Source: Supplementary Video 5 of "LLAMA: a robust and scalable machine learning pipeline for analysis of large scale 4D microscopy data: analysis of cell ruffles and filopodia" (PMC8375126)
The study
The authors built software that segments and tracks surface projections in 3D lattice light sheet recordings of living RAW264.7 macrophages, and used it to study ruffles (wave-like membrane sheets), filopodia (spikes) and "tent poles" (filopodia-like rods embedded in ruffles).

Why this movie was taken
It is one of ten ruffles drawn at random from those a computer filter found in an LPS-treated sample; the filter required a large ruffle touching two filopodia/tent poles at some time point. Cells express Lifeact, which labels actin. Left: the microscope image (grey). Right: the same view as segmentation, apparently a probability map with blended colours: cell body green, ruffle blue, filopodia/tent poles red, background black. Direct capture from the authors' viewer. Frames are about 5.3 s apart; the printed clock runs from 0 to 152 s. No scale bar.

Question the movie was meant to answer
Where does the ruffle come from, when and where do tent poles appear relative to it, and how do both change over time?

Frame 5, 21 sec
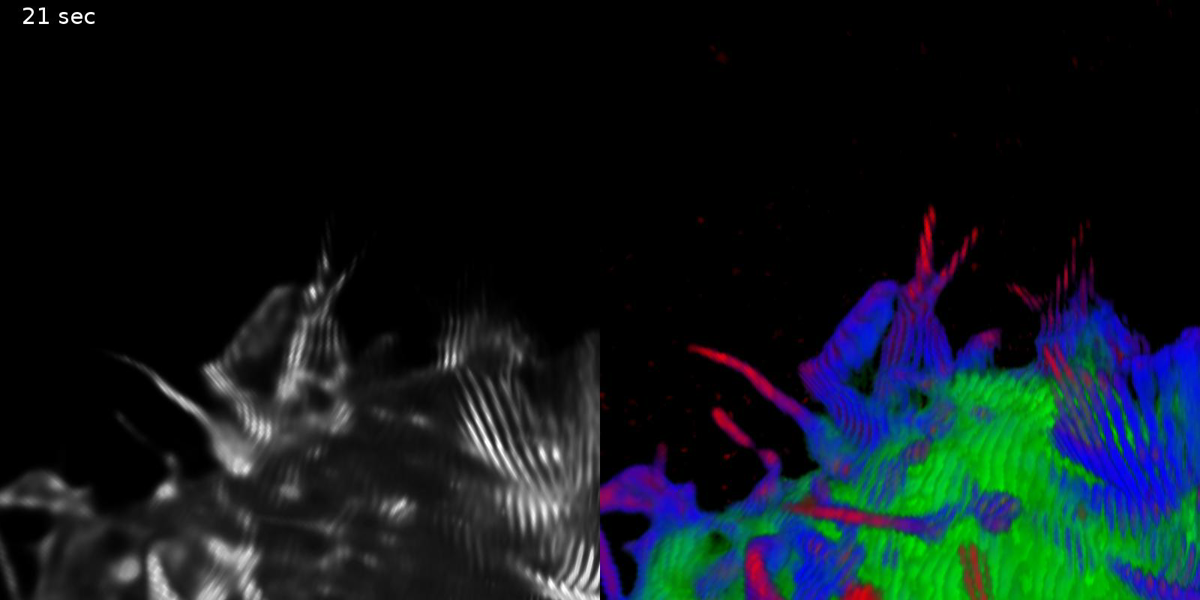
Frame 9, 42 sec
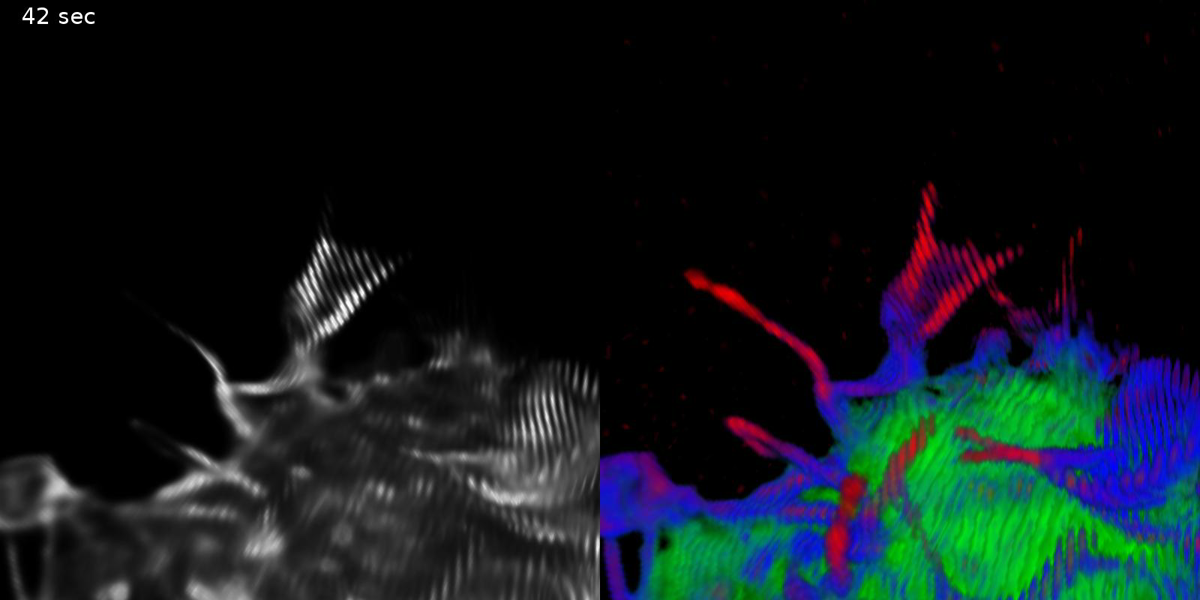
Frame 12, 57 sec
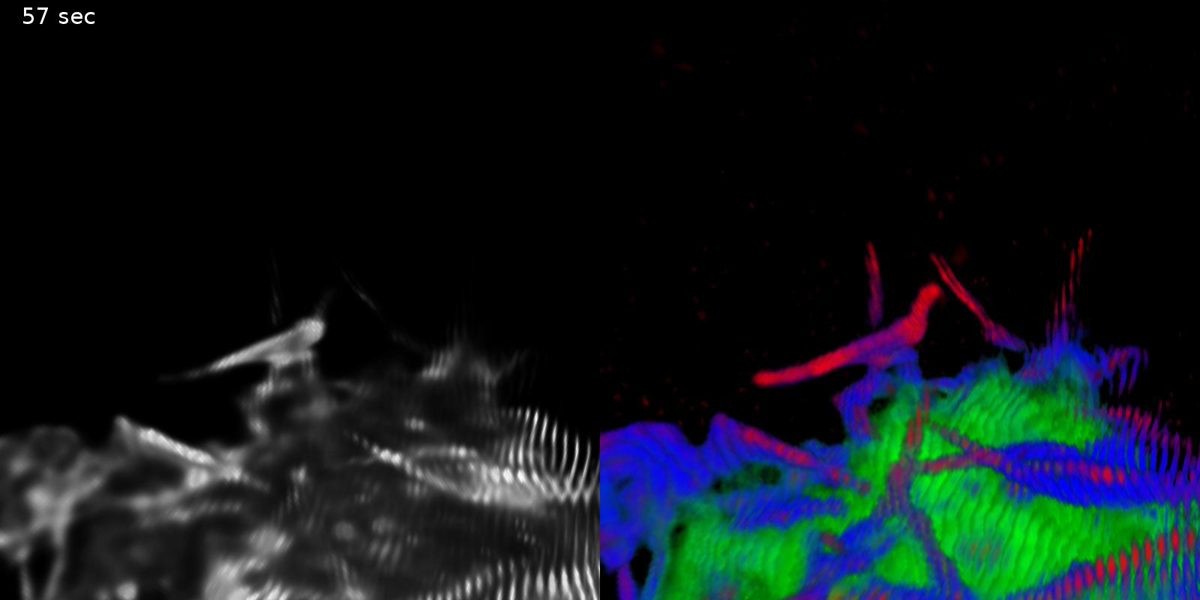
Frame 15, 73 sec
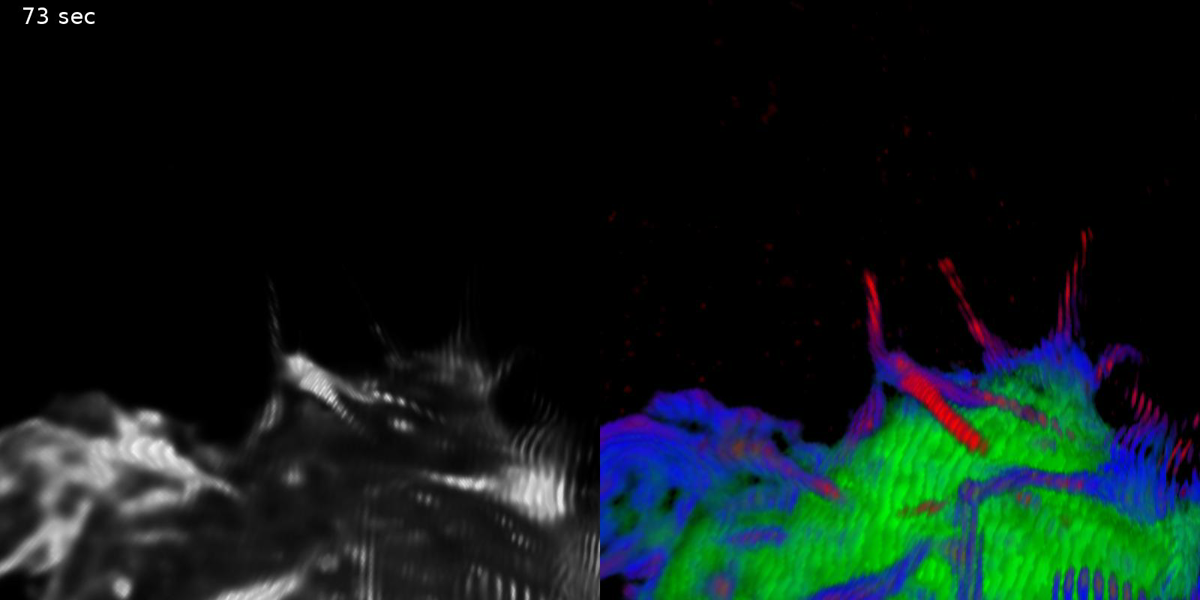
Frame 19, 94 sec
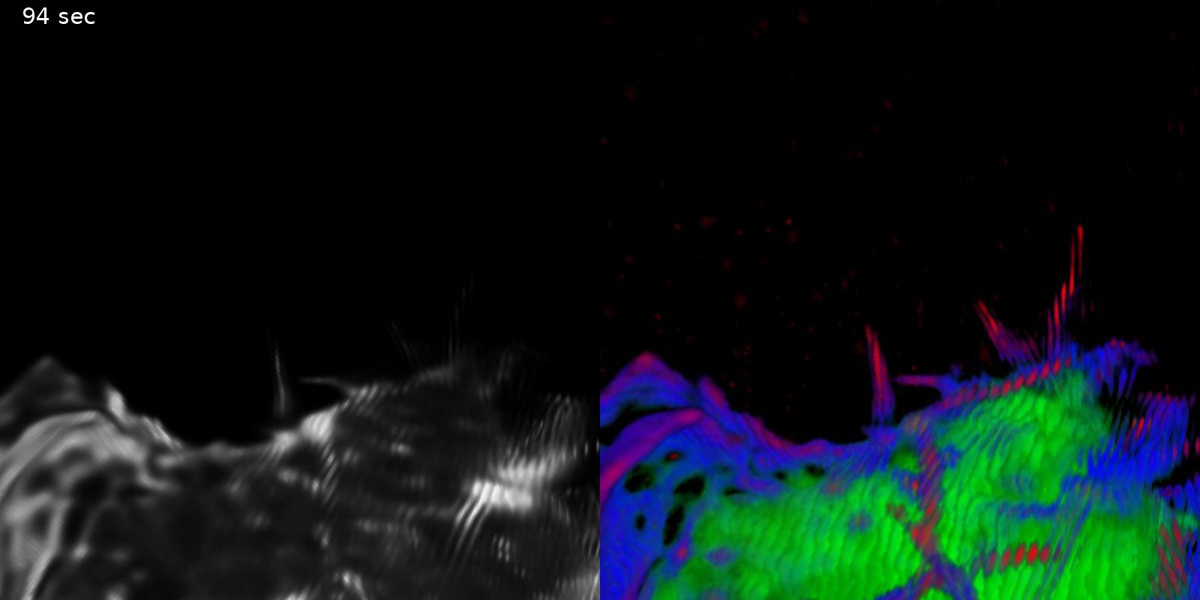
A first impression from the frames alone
The poles seem to circle the stalk in one direction for more than a full turn. Seen in frames: if the pole or pole-like corner is followed through each step, it points outward and away from the filopodium (42 s), then lower on that side (47 s), down toward the filopodium's side (52 s), out on that side (57 s), nearly upright (63 s), over to the far side (68 s), inward over the body (73 s), and inward on the filopodium's side (78 s). In this view every step has the same sense, adding up to roughly 1.4 turns in about 36 s. The notes describe the fast swing at 57-73 s but not one handed rotation starting at 42 s. Inference: a steady sense would point to a rotary or precessing driver at the stalk (coiling web, torque in the base, twisting actin) rather than random flopping or a single release of tension. Caveats: two poles could be swapped between frames, 5.3 s sampling is coarse for these steps, and the motion is a projection. A cell-wide handedness is not supported: a spike on the neighbouring ruffle's peak swings the opposite way (110-126 s), and the folded rod turns back between 120 and 126 s.

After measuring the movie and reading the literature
Twisting poles seen, but no proven full turn
In one recorded event, two actin rods joined by a membrane sheet swing quickly as the sheet collapses on a macrophage, but the pictures are too far apart in time, and the two rods too alike, to show that they circle in one direction for more than a turn.

What cannot be shown comes first. Deciding whether tent poles circle their stalk needs the 3D volumes, pole identities and about 1 s sampling. None is available here, and the tests that could be run on this single event do not support a turn of more than 360 degrees.

LPS-treated macrophages throw up membrane sheets stiffened by actin rods, the tent poles. As the sheet collapses the rods twist, which is thought to close a fluid-filled vesicle. The first reader proposed that one pair circles in one direction for about 1.4 turns in 36 s.

Seen: between 42 and 84 s two arms joined by a sheet change direction greatly. My hand-read angles reproduce the reader's chain, 501 degrees clockwise; 16 of 256 ways of choosing the pole give such a chain, and none gives it counter-clockwise.

Against: every such chain needs frame 10 to 11, which is 182 degrees one way and 178 the other. With steps limited to 140 degrees, 0 of 256 remain. Chains as long arise in 47% of time-shuffled and 64% of random angle sets. The cheapest two-pole tracks give net turns of about 90 to 180 degrees, and nearly equally cheap ones give opposite senses for the two poles. In the next frame (84 s) the shortest-path motion is back the other way, though larger clockwise steps cannot be excluded. A neighbouring filopodium leaves its place just as a new rod appears, so a third pole may be mixed in.

Against my own reading: frames 12 to 16 fit a clockwise sweep of about 302 degrees with moderate steps, in 2 of 32 pole choices. Chance gives this in 3 to 8% of trials, and it survives reading error in 44%. That is a hint, not a result.

In three sister movies I followed one pole each. None of 3 circled; 3 of 3 turned back in projection, though in Video 4 the poles may have been swapped at the turn. This says nothing about the many poles I did not follow.

The source paper already reports rapid twisting in 9 of 10 sampled ruffles. Its five figures and both supplementary documents add nothing on sense or turns. The nearest other paper opened, on rotating single filopodia, reports mostly counter-clockwise tips at far lower speed, and quotes macrophage filopodium sweeping with a period near our frame interval, so aliasing is a danger.

Verdict: known twisting, over-read as steady rotation. Mechanism is untested. The primary tent pole paper could not be opened, so nothing is claimed as new.

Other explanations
(a) One-way rotation of the pair by more than a turn, driven at the stalk: about 6%. For: 16 of 256 identity choices give it, none counter-clockwise. Against: needs the undefined 182 deg step; 47-64% chance; apparent reversal at f17.
(b) A third pole enters the track at f10->f11, so that the chain joins different structures: about 14% as the main explanation. For: the long left filopodium of f9-10 is gone from its place in f11, when a long left-pointing rod appears. Against: a faint thin spike from f11 on could be the same filopodium (pictures). The brightness test failed because of neighbouring structures.
Contributing factors, not exclusive: (c) projection and motion during the volume scan distort dotted rods; not measurable here. (d) Aliasing: PMC8960877 quotes macrophage filopodium sweeping at 0.191 Hz, period 5.2 s, close to the 5.3 s frame interval; not testable at this sampling.

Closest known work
Nearest opened: PMC8375126 (source): same movie; rapid twisting in 9/10 ruffles. Left over: only sense and number of turns, which this movie cannot settle.
PMC8960877 (opened): single filopodia rotate; of 68 tips 51% counter-clockwise seen from the tip, 9% clockwise, 40% unclear; mean 0.4 deg/s when free, against about 14 deg/s implied by the reader's chain. Different: single filopodia, not a pole pair with a sheet.
PMC8355319 (opened): lattice light sheet of macropinosome formation; describes the tent pole twist model and found most events formed by ruffle collision; no handedness in the passages read.
PMC8042924 (opened): Rac1 ruffles without tent poles.
Condon et al. 2018 J Cell Biol (primary tent pole paper): not opened, not found in the collection; known only through passages in checks. It may already describe the sense of twist.
PMC5736583 (abstract only): right-screw rotation of growth cone filopodia.

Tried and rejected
Nearest-angle tracking of two poles: ambiguous at several steps. A first chance test used shortest arcs only and missed the reader's own chain (0 of 256), so its result is not used; the replacement finds it. The 'any-window' figure printed for f9-17 in a check was not run (window longer than the pool) and is not used. Extending the sweep to f17 with steps up to 140 deg: 0 of 64 chains; with 240 deg: 5 of 64, but so do almost all shuffles. Brightness comparison of filopodium and thin spike: contaminated. Depth from dot spacing: not attempted, view unknown. All angles rest on one reader's manual points.

